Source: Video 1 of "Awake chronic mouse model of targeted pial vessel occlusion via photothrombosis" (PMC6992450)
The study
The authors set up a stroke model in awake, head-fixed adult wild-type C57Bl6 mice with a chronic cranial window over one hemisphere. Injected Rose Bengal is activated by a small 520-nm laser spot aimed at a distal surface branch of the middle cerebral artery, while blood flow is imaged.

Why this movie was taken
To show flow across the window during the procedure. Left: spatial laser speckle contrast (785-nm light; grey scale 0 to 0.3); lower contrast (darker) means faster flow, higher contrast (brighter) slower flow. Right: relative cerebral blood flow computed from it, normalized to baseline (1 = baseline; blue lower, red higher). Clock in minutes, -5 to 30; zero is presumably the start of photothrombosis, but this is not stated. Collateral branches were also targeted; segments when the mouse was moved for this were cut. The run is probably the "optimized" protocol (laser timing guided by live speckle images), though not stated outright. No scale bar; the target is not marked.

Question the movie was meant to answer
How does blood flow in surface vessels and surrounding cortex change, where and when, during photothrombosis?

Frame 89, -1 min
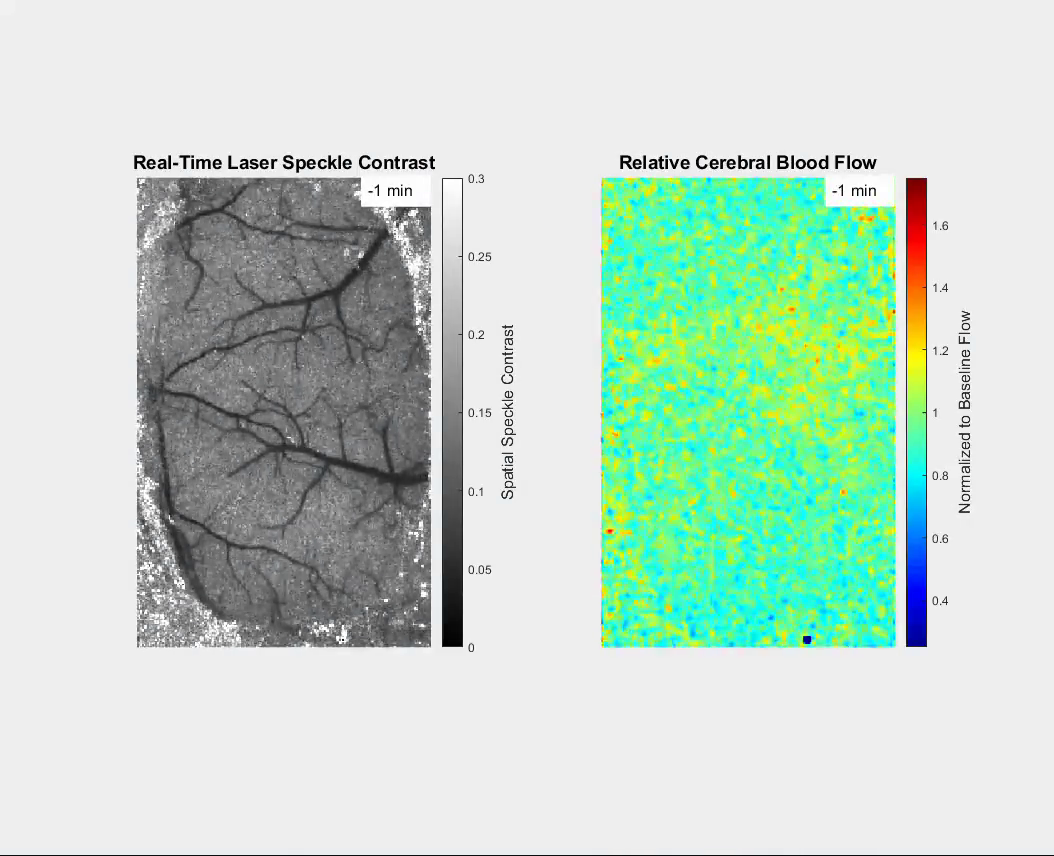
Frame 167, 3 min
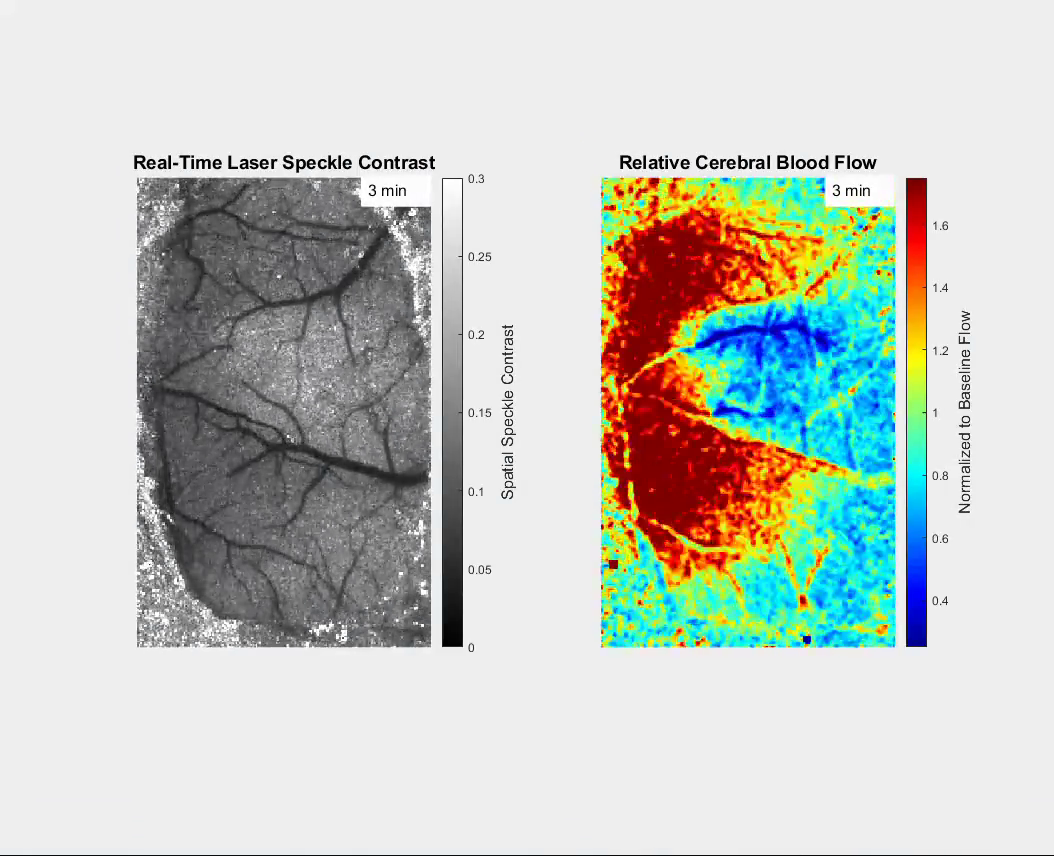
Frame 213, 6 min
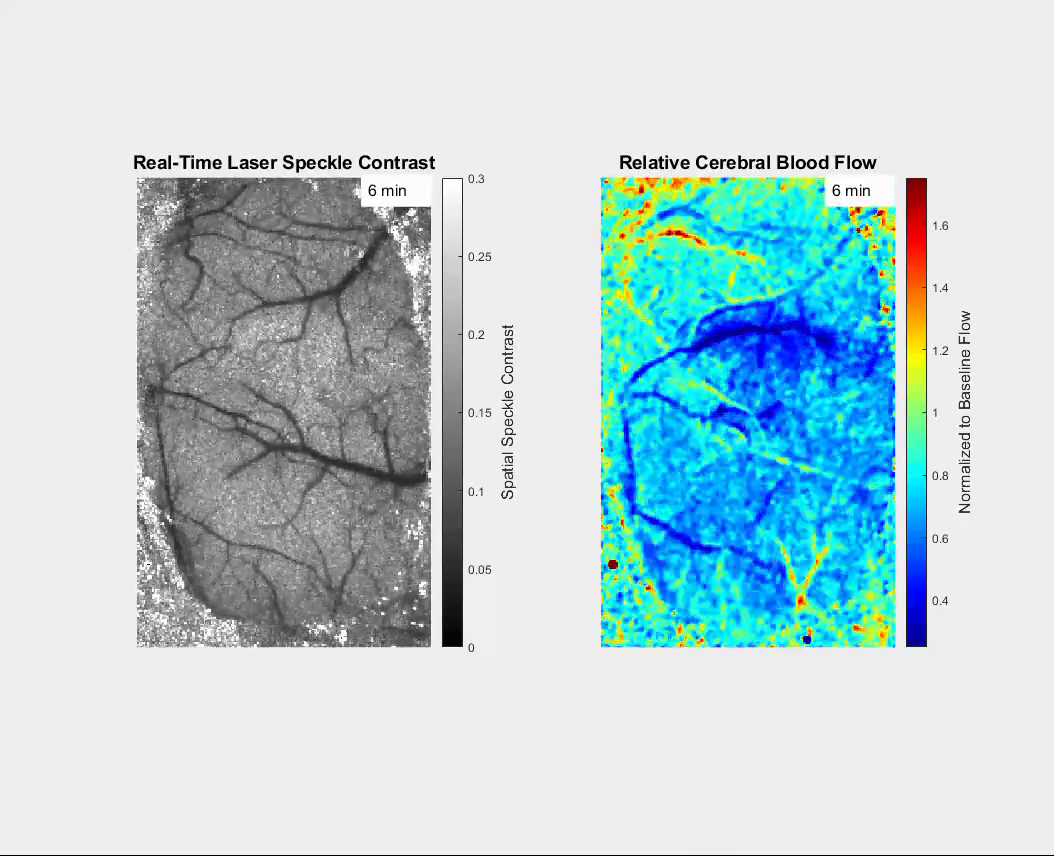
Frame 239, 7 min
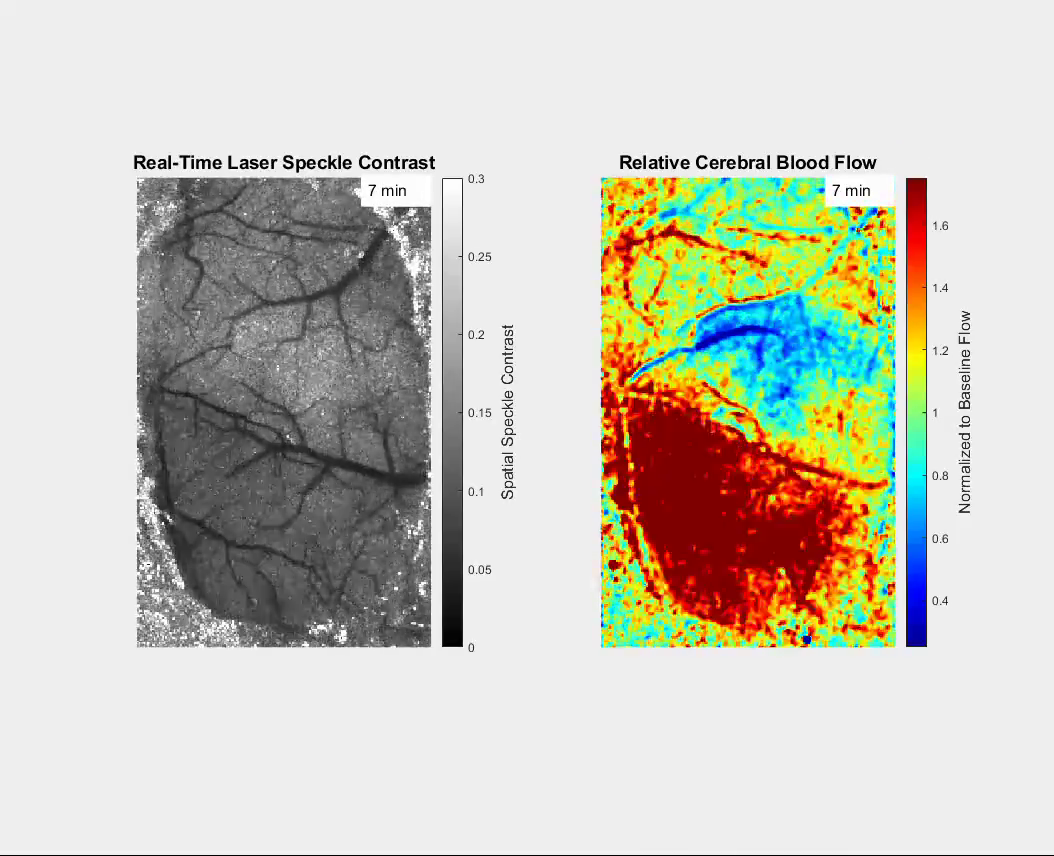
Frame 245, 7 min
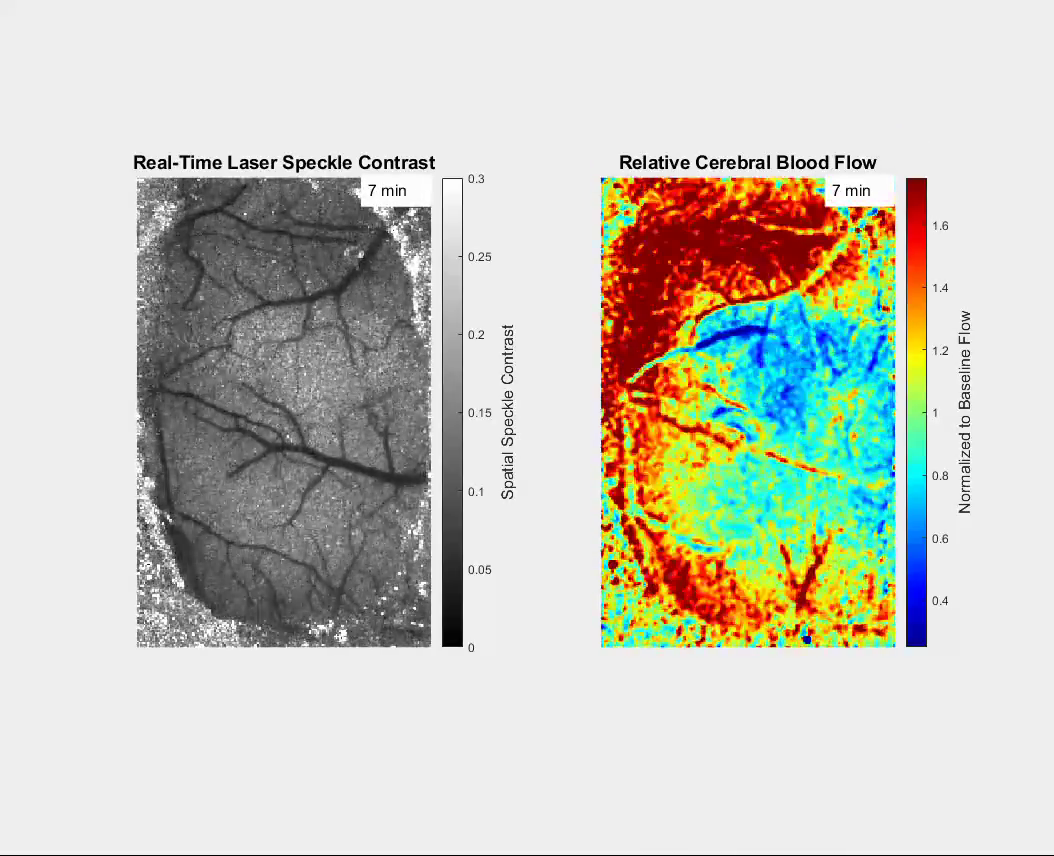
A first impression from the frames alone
An early, short-lived fast-flow vessel at the distal end, a candidate first collateral. Seen: by about 3 min (frame 161) a thin diagonal vessel at the distal end carries more than baseline flow, although the root-side hyperemic front has not reached it. By 4 min (frame 181) it is among the fastest lines there. After the probable cut near 4.7 min and the 5 min surge it is no longer elevated (frame 213 onward). It appears to lie nearer the second trunk than the later winding vessel. Known: pial collaterals can speed up when a neighbouring branch closes, and the background says collaterals were also targeted. Inference: this could be the first collateral recruited, then lost to targeting, clotting or constriction, before the winding vessel takes over.

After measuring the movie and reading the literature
Blocked detour sends blood through a neighbour
In one mouse, after one small bridge vessel feeding the stroke area was closed, a neighbouring vessel from the same stem became clearly faster, then lost that gain across a second edited-out gap in which the researchers may have targeted its far end.

Two limits come first. This is one vessel in one mouse with no second movie, and both moments of change lie in footage the authors removed. Flow direction, vessel type and the laser log cannot be tested.

The observation is real. The diagonal vessel's flow index over its flanks is at or above 1.79 in 19 of 19 decoded frames from 157 to 193, against a maximum of 1.45 in 45 baseline frames and 1.36 in 254 later ones. Among 236 blocks of vessel across the window, the five on the diagonal rank first to fifth for rising and then falling, and none of 231 others reaches 1.25-fold both ways. The raw profile stays a centred dip and image shift is constant over the rise, so it is not an edge artefact.

The movie clock is spliced: its surges match Fig. 3b with gaps at real minutes 3.4-9.5 and about 12-13, when the mouse was repositioned to target collaterals. A stem at the window edge splits into a winding arm, which joins the distal target branch, and the diagonal. Across the first gap the winding arm falls from 2.20 to 1.27 as the diagonal rises. Fig. 3c shows that hidden interval: the winding arm, circled as the target, disappears while the diagonal darkens. So the reader's "first collateral" is better read as the second. The "later" winding vessel is the first arm partly reopening.

Why the diagonal then failed is less certain. The paper's second arrow marks a small arc beyond it, whose left limb is the best-ranked block off the diagonal (6th of 236). But a well-placed trace of the arc's top rises only weakly (9 of 19 frames above threshold); the diagonal loses flow on its stem side more than its arc side; and the winding arm does not recover when the diagonal falls. Laser targeting in that gap remains likeliest, about 60%, with spontaneous clotting or constriction about 30%.

The paper says collaterals were chosen from flow redistribution and marks both targets; it does not describe or plot the diagonal. All seven figures and the supplement were checked. The nearest independent result is immediate opening of bridges after ligation of the main branch in rats (PMC7067739); deliberate collateral closure is also known (PMC6382883). What remains is a single measured example of flow moving to a sibling arm: tidy, but expected, so interest is low.

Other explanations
1) Spontaneous clotting, constriction or a changed pressure balance stopping the diagonal, about 30%. For: the stem-side half is lost most; the cut hides the event. Against: the loss falls in a targeting gap. 
2) Rise caused by something else hidden in the 6-min first gap, about 10%. Against: Fig. 3c shows it starting as the winding vessel closes. 
3) Hyperemic waves, about 5%. Against: elevated before and between waves; the waves at 199 and 240 do not raise it. 
4) Displaced-edge or division artefact, about 1%. Against: centred dip in raw speckle, and 0 of 231 other blocks share the pattern. 
5) A vein, about 10%. Against: it shares the stem with the winding arm, which is continuous with the target artery. Identity was not measured. 
6) Same vessel as the later winding one: rejected, separate arms.

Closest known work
Nearest: PMC6992450 (source, opened): same mouse, both collateral targets marked and choice by flow redistribution stated; the diagonal is visible in Fig. 3c but not described. 
PMC7067739 (opened): rat anterior-middle cerebral artery bridges become visible in speckle images immediately after distal artery ligation; same phenomenon, but after main-branch closure, not closure of a sibling bridge. 
PMC6382883 (opened): 1-2 anterior branches lit to control collateral flow; no sequential rerouting in the passages read. 
PMC11277306 (opened): collaterals establish during progressive occlusion and weaken on reperfusion; single target. 
PMC11526934 (opened): awake mice, retrograde flow in arteries linked to anterior branches. 
PMC11021487 (title and opening only): redistribution after selective vessel ablation. 
Left as new: the measured on-off course of one sibling arm, in one animal.

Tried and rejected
Winding-vessel path on its right arch: no step; left limb used instead. Arc trace 1 was misplaced, with almost no change (1.10 to 1.16). Arc trace 2 gave 1.33 to 1.65-2.05, but its right end wandered about 4 px off. Arc trace 3, better placed, gave only a weak rise. First whole-window block test (148 blocks) did not put the diagonal among its top 14, although the vessel is plainly visible; I judged its vessel mask and background unsuitable and repeated it with a mask made from both epochs and vessel-free background, where 57 skeleton pixels lie on the 60-point diagonal path. In the failed version 12 blocks rose and fell by more than 0.15; in the repeat a few other vessels, up to about 1.25-fold, also rose and fell, so some general change across the cuts exists.

